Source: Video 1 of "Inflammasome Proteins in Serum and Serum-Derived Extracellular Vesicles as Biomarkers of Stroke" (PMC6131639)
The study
The authors measure inflammasome proteins in serum, and in extracellular vesicles (EV) isolated from serum, of stroke patients and control donors. They also compare two commercial EV isolation kits, Invitrogen Total Exosome Isolation reagent and ExoQuick.

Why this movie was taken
It is part of the basic description of the isolated EV by nanoparticle tracking analysis, in which particles suspended in liquid are filmed and their movement is used to estimate size and concentration. This is the representative sample for the Invitrogen kit; a companion video shows ExoQuick. The preparation, from serum of stroke patients, was vortexed, diluted 1:1,000 in sterile PBS and filmed on a NanoSight NS300. There are no cells. No fluorescent label is mentioned; in this method particles normally appear as bright spots of scattered laser light on a dark background. Single greyscale panel, 640 by 480 pixels, 240 frames. Frame interval and scale are not given, and no clock or scale bar is visible.

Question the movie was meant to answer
What particles are present in the isolate, how many are there, and how do they move?

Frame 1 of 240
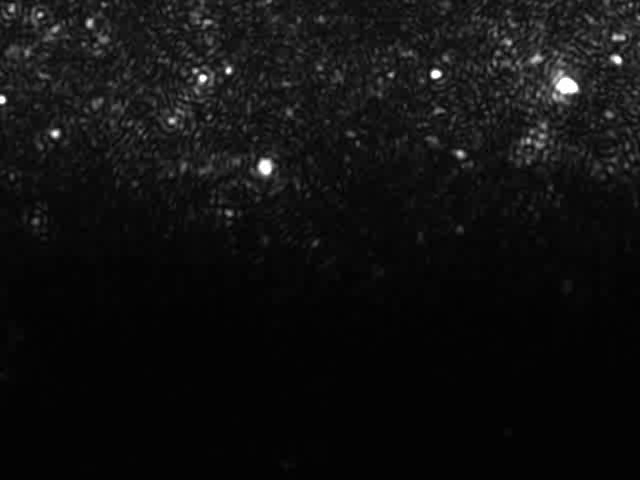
Vesicles that cells released into the blood of stroke patients are now suspended in saline, away from those cells. Extracellular vesicles are membrane-bound packets that bud from the plasma membrane or leave when endosomal compartments fuse with it; platelets, blood cells, endothelium and possibly injured brain could all contribute. The study asks whether they carry inflammasome proteins, which drive caspase-1 activation and inflammatory signalling. This movie cannot show that cargo: it tests only which particles are present and how they move. In still liquid, water molecules jostle each particle, and smaller ones diffuse faster, so tracked motion yields hydrodynamic size.

The isolate already looks mixed. About ten distinct scatterers stand out among many faint ones, and a few are far brighter. Scattering rises very steeply with size, so the brightest are probably large vesicles or clumps, although brightness also depends on composition and position in the beam. Kits of this type precipitate vesicles with polymer, and from serum they can also bring down lipoproteins and protein aggregates, which would look alike here. Rings around several spots suggest particles above or below focus. The dark lower half is probably poorly illuminated rather than empty, so counting there would underestimate concentration. One frame cannot yet reveal diffusion or flow.

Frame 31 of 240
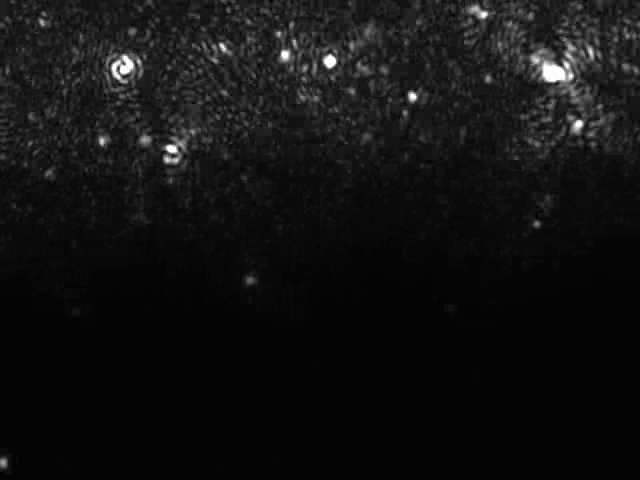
The suspending liquid is carrying the whole isolate through the chamber, so the still-liquid picture I gave earlier does not hold here. Neighbouring particles, bright and faint alike, move the same way at about 8% of the field width every five frames. Nearly half the field has therefore been replaced, and the large scatterer now near the trailing edge is a newcomer, not the one seen at the start. Extracellular vesicles have no motor of their own, so shared drift points to bulk flow, probably a pump or convection. Diffusion is the small wander left over: paired particles largely keep their spacing while travelling, with slight changes. Sizing must subtract the drift first.

The original brightest particle dimmed markedly on the way across, and others gained or lost rings, probably by moving through focus and uneven light. That weakens my reading of brightness as size. A spot in the dark region supports poor illumination there, not emptiness.

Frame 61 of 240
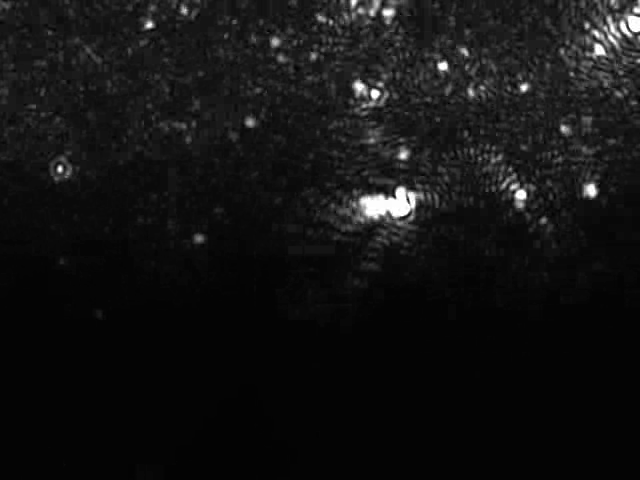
The flow keeps delivering fresh isolate, still about 8% of the field width every five frames, so about half the particles have been replaced again. Its steadiness favours sustained bulk flow over a passing disturbance. A faint particle in the dark region travels at nearly the same rate, so particle-bearing liquid extends there too.

The new dominant scatterer is probably an irregular clump rather than one round vesicle. While it crosses with almost no sideways wander, its pattern changes from lobes to rings to an elongated two-part blaze, and its flares swing around it. Tumbling would explain this, though focus and uneven light could contribute. Clumping would fit polymer precipitation, which can join vesicles, lipoproteins and protein, but composition is invisible here.

My earlier account of dimming therefore needs tumbling added as a possible cause. The clump's glare may also hide small vesicles nearby, undercounting them. The pairs seen do not demonstrate fusion or splitting.

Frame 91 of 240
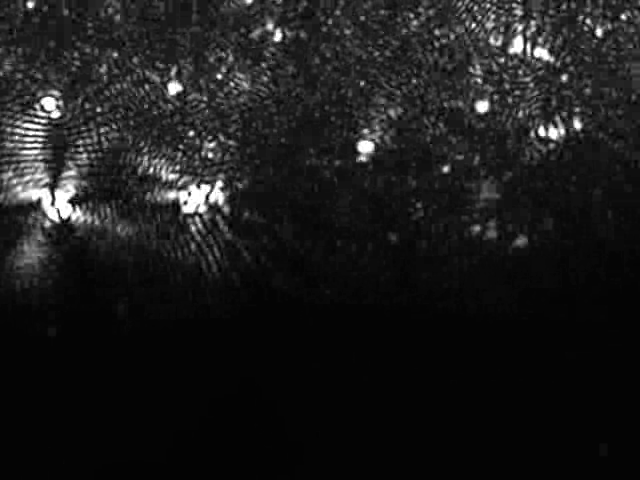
The flow still carries the isolate along and has replaced about half the field again. The particles now cover roughly 9% of its width every five frames late in the interval, against about 8% earlier, so bulk drift is not perfectly constant. The large clump crosses as one object, with no visible break-up and little sideways wander, while its flares keep swinging around it. This strengthens the case for a cohesive, tumbling, irregular aggregate, though it does not reveal what it contains.

The particle trailing it, once a modest compact spot, now scatters as a bright, many-lobed patch. It may be a second aggregate turning or moving through focus; nothing shows other particles joining it. The gap between the two widens slightly, so they are not approaching. Another scatterer flares strongly and then falls back to a modest spot, again too fast to suggest vesicle growth or loss. Around the clumps, interference fringes could hide small vesicles or be counted as false ones, so the count could err either way.

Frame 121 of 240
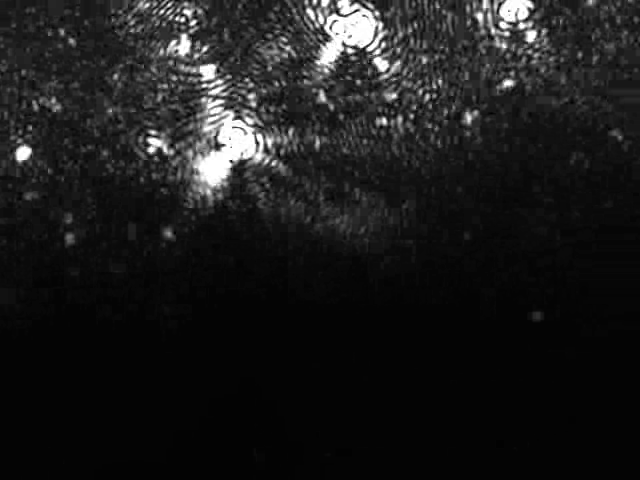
Bulk flow keeps replacing the isolate, but not all particles ride at the same speed. One compact particle moves about 10% of the field width every five frames at first, then nearer 8%, and it steadily pulls ahead of the large scatterer behind it. They probably lie at different depths, since laminar flow is slower near a wall. Subtracting a single drift value would then leave residual motion that could be mistaken for diffusion, biasing size.

Both earlier clumps have left, and three new large scatterers have arrived, so coarse material recurs in this preparation and is not a single stray clump. The nearest entered as a modest group of lobes, then became a ringed blaze with shifting flares. Tumbling remains possible, but moving through focus or into brighter light fits the rings as well. The patch beside it grows out of a flare, so it is not evidence of another vesicle attaching. Repeated glare makes this stretch especially poor for counting small vesicles.

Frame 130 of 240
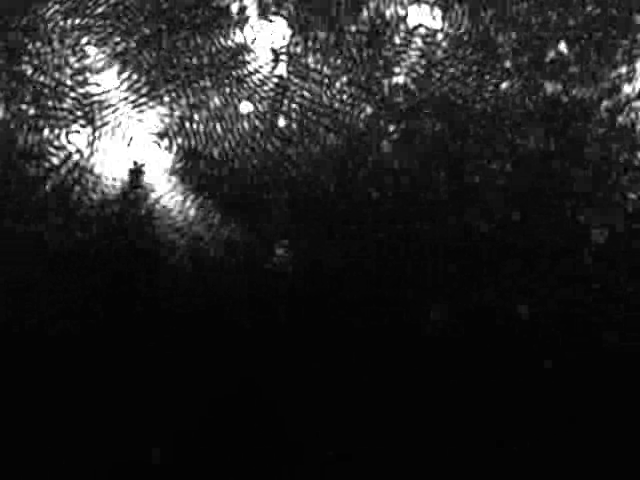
The isolate keeps flowing, and its large scatterers again travel at different speeds, which now brings two of them closer together. The dominant clump covers about 8 to 9% of the field width every five frames, while the smaller ringed particle ahead of it covers only about 7%, so their gap shrinks by roughly a quarter. The slower particle changes from uneven lobes to clean concentric rings, as expected if it lies outside the focal plane. It therefore probably rides in a slower layer, and the clump is overtaking it at another depth; nothing here shows attraction or joining.

The clump's flares swing around it and brighten abruptly at the end, too fast for added material. This favours tumbling, although uneven light could contribute. The bright patch I took for a flare shifts and merges with this glare, supporting that reading. Another bright scatterer enters upstream, so coarse material keeps recurring and masking small vesicles.

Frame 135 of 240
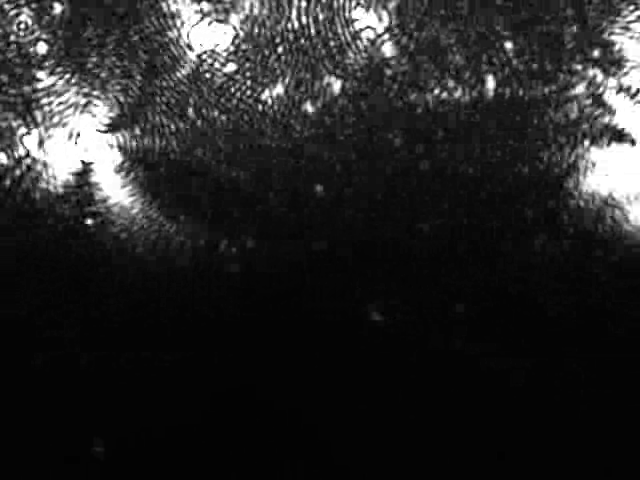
The flow carries the next batch of coarse material into view while the dominant clump nears the exit. The new upstream scatterer expands from a sliver to a blaze rivalling that clump, but most of this growth is simply its entry into view. Large scatterers therefore follow one another closely, although nothing shows them joining.

The dominant clump's bright core now advances only about 7 to 8% of the field width, against 9 to 10% for faint particles in the dark region. They may ride in different flow layers, though the clump's changing glare makes its centre uncertain. Its upper flare shortens while the lower one persists and varies in length. Tumbling still fits, but more weakly than a clear rotation would.

A compact particle beside the clump stays bright for several frames, then fades abruptly among the fringes. It probably left focus or was masked rather than broke up; interrupted tracks like this make diffusion, and therefore size, harder to estimate.

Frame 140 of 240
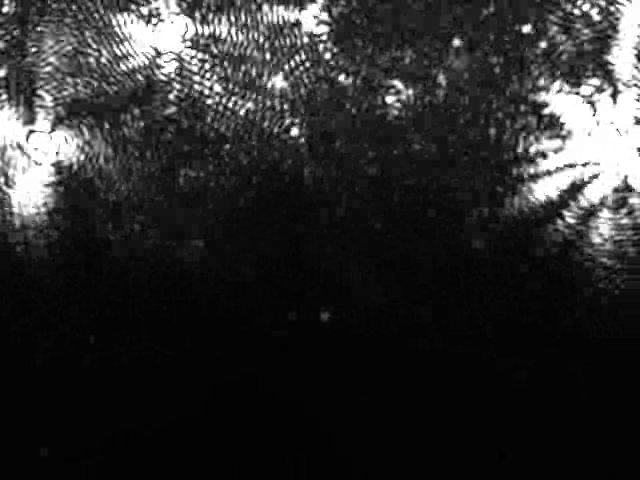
The dominant clump turns a different face to the beam as the flow carries it toward the exit. Its slanting flare fades away, only a sideways blaze remains, and then a new flare grows straight down from the clump within two frames. Losing scatter in one direction and gaining it in another is what a rotating irregular aggregate would do, so tumbling fits better than it did in my last note, though uneven light could still contribute.

The next clump now lies mostly in view and has spread into dark-gapped spokes, probably interference among several scattering parts or edges. Nothing shows it assembling.

A compact particle below the first clump almost vanishes, then brightens again where the flow should have carried it. Such blinking supports focus change or masking over break-up when tracks are interrupted. Two faint particles in the dark region drift about 8% of the field width, while a ringed particle moves more slowly, so depth-dependent flow remains likely.

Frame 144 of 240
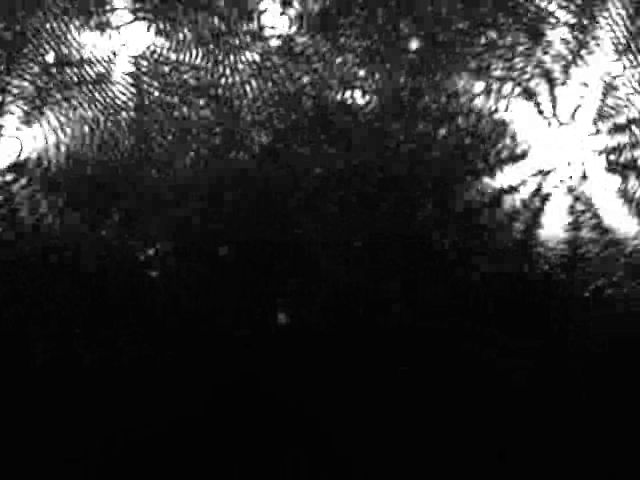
The dominant clump is turning as the flow carries it out, and this is the clearest sign so far that it tumbles. A broad fan of scattered light swings in order from below the clump, to level with it, to above it, while its downward flare fades. A sweep in one direction fits a rotating irregular aggregate better than uneven light does, although fringes from the neighbouring clump overlap the fan.

The next clump, now almost wholly in view, scatters as spokes in nearly every direction. Some spokes below it dim and new ones brighten within a frame or two, so it is probably also turning or changing focus. Nothing shows material joining it.

A compact particle between the clumps dims to a faint trace, while another in the dark region brightens slightly. Isolated particles still drift about 8% of the field width every five frames, against 6 to 7% for the other clump near the exit, again suggesting different flow layers, though its centre is uncertain.

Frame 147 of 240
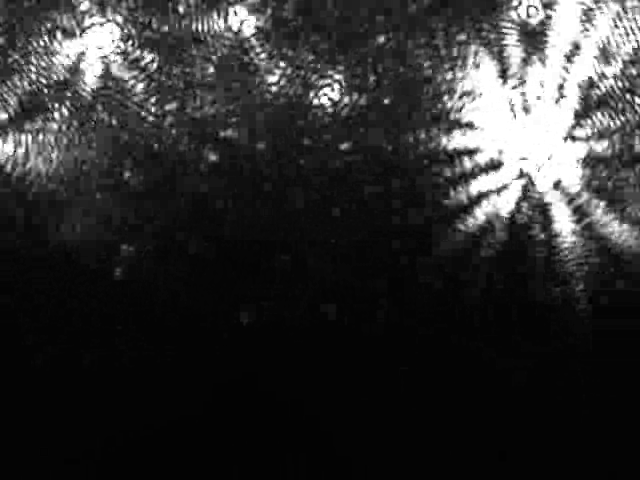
The second clump is now showing the same kind of turning I inferred for the first, which has just been carried out of view, leaving mainly fringes. Below the second clump, one spoke of scattered light swings sideways frame by frame while the next follows into its place, and another appears behind it. This ordered sweep fits a tumbling irregular aggregate better than the simple focus change I left open. The spokes above it do not follow so neatly and briefly merge into a broad patch, so focus or overlapping fringes probably contribute. The scatter remains centred on one travelling core, with no visible break-up or joining.

Small particles in the dark region drift about 9 to 10% of the field width every five frames, against roughly 7 to 8% for the ringed particle between the clumps. Different flow layers would fit, but over only three frames ordinary diffusion could account for much of that gap. Several compact particles flash and dim within a frame or two, again too fast for vesicle growth or loss.

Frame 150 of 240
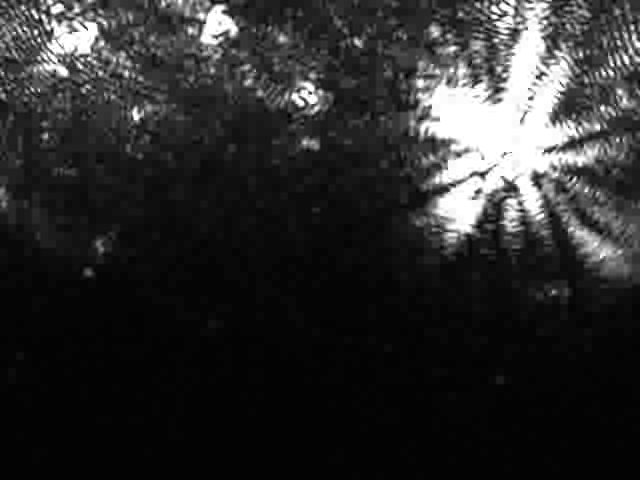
The second clump keeps changing orientation as the flow carries it along, but its turn is less orderly than I read at the last step. A new spoke of scattered light opens in the dark gap below it and the spokes beneath then shorten, while those on its downstream side fill into two broad patches. Tumbling remains likely, yet some spokes appear in place rather than sweeping round, so focus or interference among several scattering parts probably adds to it. The core stays single.

The first clump's fringes have nearly cleared, and a neighbouring scatterer collapses from a two-legged flare to a compact patch in one frame, too fast for break-up or dispersal.

In the dark region, two faint particles keep travelling together at about 7 to 8% of the field width every five frames, against about 6% for the ringed particle. Their spacing widens and then narrows, possibly diffusion, though changes in their blurred images could mimic it.

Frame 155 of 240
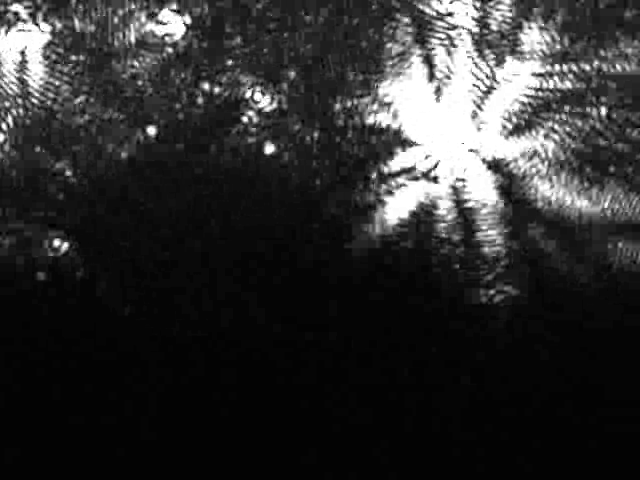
The second clump keeps redirecting its scattered light as the flow carries it, but not as one steady rotation. The slanting spoke on its lower upstream side fades and a long downward spoke brightens in its place, and a broad upstream fan then dips progressively below level. The upper spokes and the downstream side do not turn with them: the downstream patches shrink and refill in place. Rocking or three-dimensional tumbling is possible, with interference among several scattering parts or edges probably adding to it. The core stays single, with no visible break-up.

The clump covers roughly 9% of the field width every five frames, against about 7% for the ringed particle ahead, so the gap narrows slightly. Different flow layers would explain this, although the saturated core makes its centre uncertain.

A blurred particle in the dim region sharpens into a bright spot with a ring while its companion stays faint, probably because it moves toward focus. Two compact particles brighten ahead of the clump, one within a single frame. Such particles were probably present but undetected, so any single frame misses part of the isolate.

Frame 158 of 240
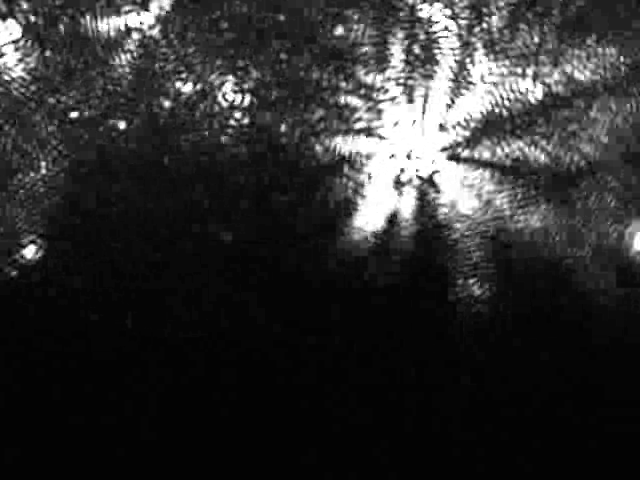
The second clump scatters less light toward the camera as the flow carries it on, and its changing pattern does not fit a simple turn in the image plane. The long downward spoke fades and the flare on its lower downstream side steepens, while the upper upstream spoke, after briefly steepening, leans outward in the opposite sense. The aggregate may be tumbling in three dimensions, but interference among its parts or a focus change fits as well. Dark specks appear in its core as saturation eases, probably interference detail rather than break-up, because no fragments separate.

The clump still gains on the ringed particle, covering about 6% of the field width against 4% in three frames. Another bright scatterer enters upstream, preceded by fringes that were probably its own.

Several compact particles blink: one in the dark region flashes for a single frame, then nearly vanishes while drifting with the flow. Such brief sightings give tracks too short to size reliably.

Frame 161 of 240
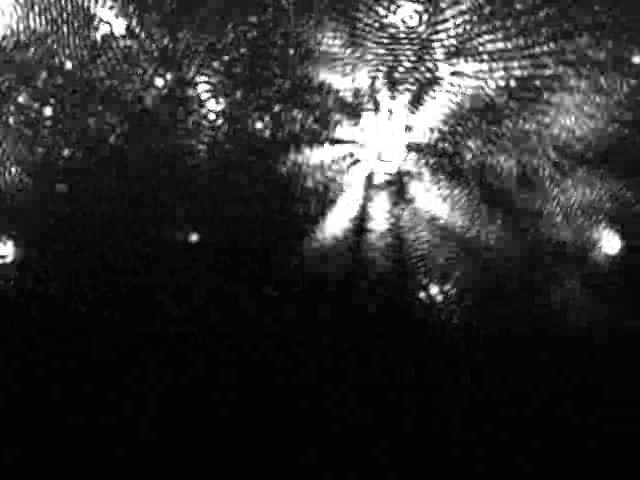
The second clump is probably rocking or interfering with its own scattered light rather than turning steadily. Its lower spokes break into a diffuse patch for one frame, then return at nearly the same angles, while the upstream fan weakens. A continuous rotation would not restore them so quickly, and neither would break-up and reassembly, so the case for progressive tumbling weakens here. Striped fringes now lie between this clump and the ringed scatterer above it, probably where their laser light overlaps rather than where material joins them.

The ringed particle ahead stretches into a chain of spots. It may have several scattering parts, so my out-of-focus explanation was probably incomplete.

The blinking particle in the dark region reappears after two nearly invisible frames, about 5% of the field width farther along, as the flow predicts. It therefore persisted while undetected. The new upstream scatterer has entered fully as a compact body and travels with the flow, about 2% of the field width per frame.

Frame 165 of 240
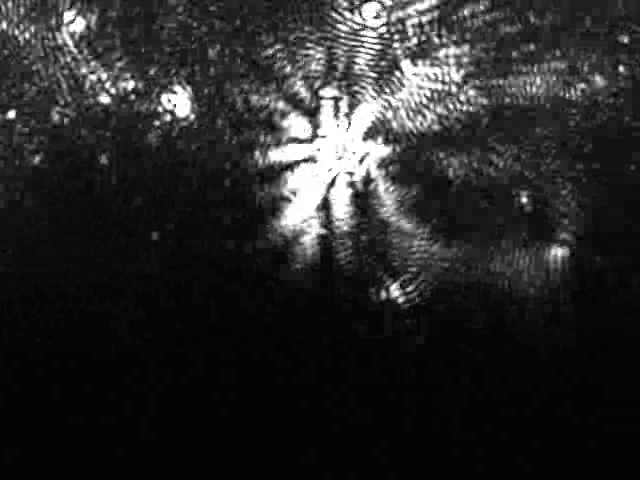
The second clump keeps reorienting as the flow carries it another 7% of the field width, but it does not turn as a simple pinwheel. On its upper side, a new downstream flare brightens and swings upright over three frames, then collapses, while the upstream spoke tips outward and breaks into fine fringes. The lower spokes do not follow this turn. Three-dimensional tumbling plus interference among several scattering parts would explain both, and no fragments separate.

The upstream scatterer shrinks from a bright compact body to a faint patch, rebrightening briefly on the way. This flicker argues against dissolving and favours changing orientation, focus or overlapping light. It advances nearly 8%, slightly gaining on the clump, whereas the particle ahead covers about 5%. That particle goes from a chain of spots back to a compact pair of lobes, so it did not break apart.

A small particle becomes visible near the upstream scatterer and drifts with the flow while the clump's upstream glare clears. It was probably masked until then, direct support for undercounting around large aggregates.

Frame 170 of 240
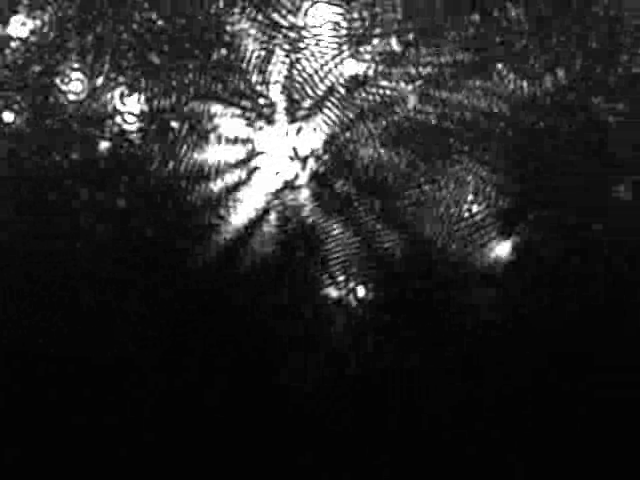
The second clump keeps redirecting its scattered light as the flow carries it another 9% of the field width, but only part of the pattern turns. The downward spoke brightens, then swings steadily toward the upstream side and fades, while the spoke on the lower downstream side narrows and holds nearly the same angle. A rigid in-plane turn would move both, so three-dimensional tumbling with interference remains the better guess. The core stays single.

The swinging spoke becomes finely striped as it reaches a smeared scatterer that sharpens into two travelling spots. The stripes probably arise where the two sources' light overlaps, not from a material bridge. The spots could be separate particles or parts of one.

The upstream scatterer nearly vanishes, then returns within a frame as a bright compact body and remains visible, strengthening the case against dissolution. A small spot near the ringed particle ahead develops rings of its own, probably through defocus, so brightness and apparent size remain unreliable guides to vesicle size.

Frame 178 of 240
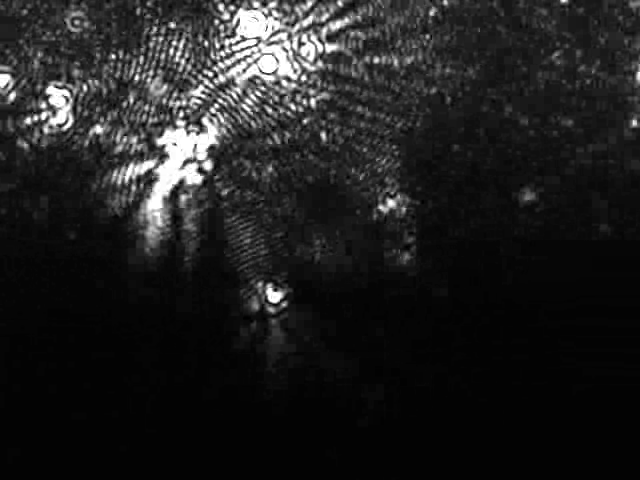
The second clump now sends much less light toward its downstream side as the flow carries it about 15% of the field width. Its fan spreads downward, fades until the spokes are short, then one lower spoke returns steeper. Its saturated core resolves into patches separated by dark gaps. The patches travel together, so a tumbling aggregate of several scattering parts remains likely, with focus and interference contributing; this is not evidence of break-up.

The two spots below it become a single ringed, lobed spot. Since their pattern keeps changing as it drifts, they were probably parts of one image or aggregate, and fusion need not be invoked. The stripes toward the clump persist while its bright spoke fades, supporting overlapping light.

The compact upstream scatterer stays bright about halfway through the interval, then dims within two frames and is barely traceable, while its neighbour brightens. The clump still outpaces the ringed particle ahead, which covers about 11%, consistent with different flow layers.

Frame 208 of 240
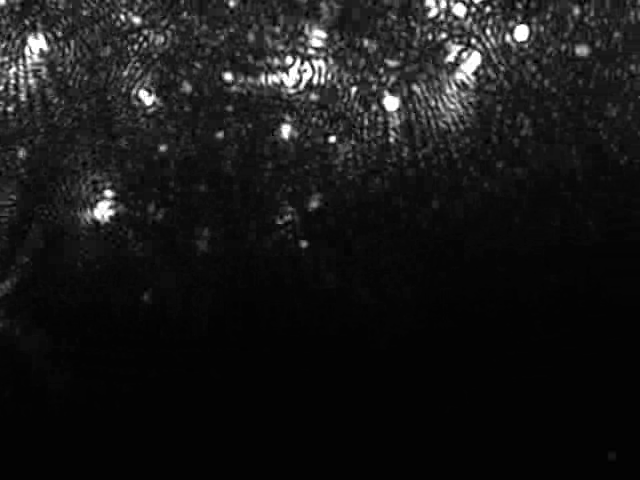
The flow has cleared the second clump from view, and more of the small-particle population can now be detected. The clump dims to a cluster of fringed patches before leaving, but they travel together, so it probably turned or changed focus rather than dispersed. Many compact spots now stand out where its glare had been. Some are newly arrived, but the change fits the view that coarse material masks small vesicles.

The trailing ringed body swings its flare from below to its downstream side while drifting about 7 to 8% of the field width every five frames. The turn suggests a smaller tumbling aggregate, although interference could mimic it. The lobed body in the dark region, which once looked like two spots, crosses and leaves as one saturated scatterer with shifting flares, so coarse material lies in the weakly lit liquid too.

A compact particle near the height of the trailing ringed body moves faster, about 9%, and blinks from bright to faint and back along its path. It probably rides a faster layer and persists while nearly undetected. Two more large scatterers sharpen upstream, one from faint speckle to rings and then stripes, so coarse material is still arriving. Nothing shows it assembling.

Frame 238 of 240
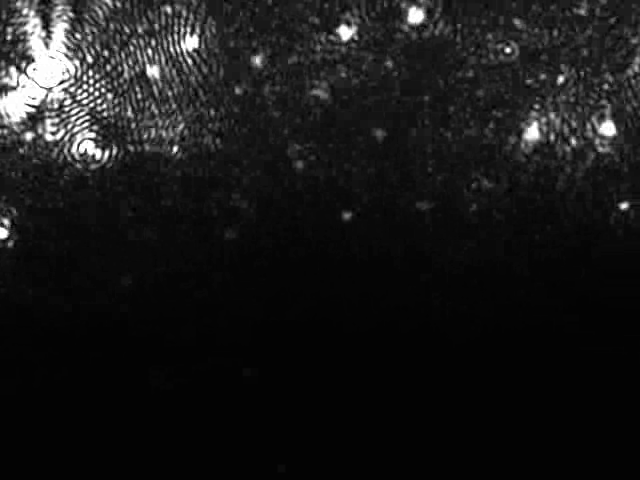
The flow brings another dominant clump across, and of the two upstream scatterers I called large in my last note, only one stays so. It goes from a striped patch to a saturated blaze, then its main flare gives way to two upward ones and a slanting one; three-dimensional tumbling probably contributes. The other fades to a modest spot among fringes, so brightness alone misjudged its size.

That fading particle covers about 8% of the field width every five frames, against 6 to 7% for the clump, narrowing their gap by over a third, as expected for different flow layers. A smaller ringed body keeps a nearly steady spacing from the clump. It may share the clump's layer or be attached, but the fringes between them, which cross into a grid, look like overlapping light.

As the film ends, coarse aggregates still accompany many small particles. Composition remains unknown, and flow, masking and blinking make any size or count uncertain.

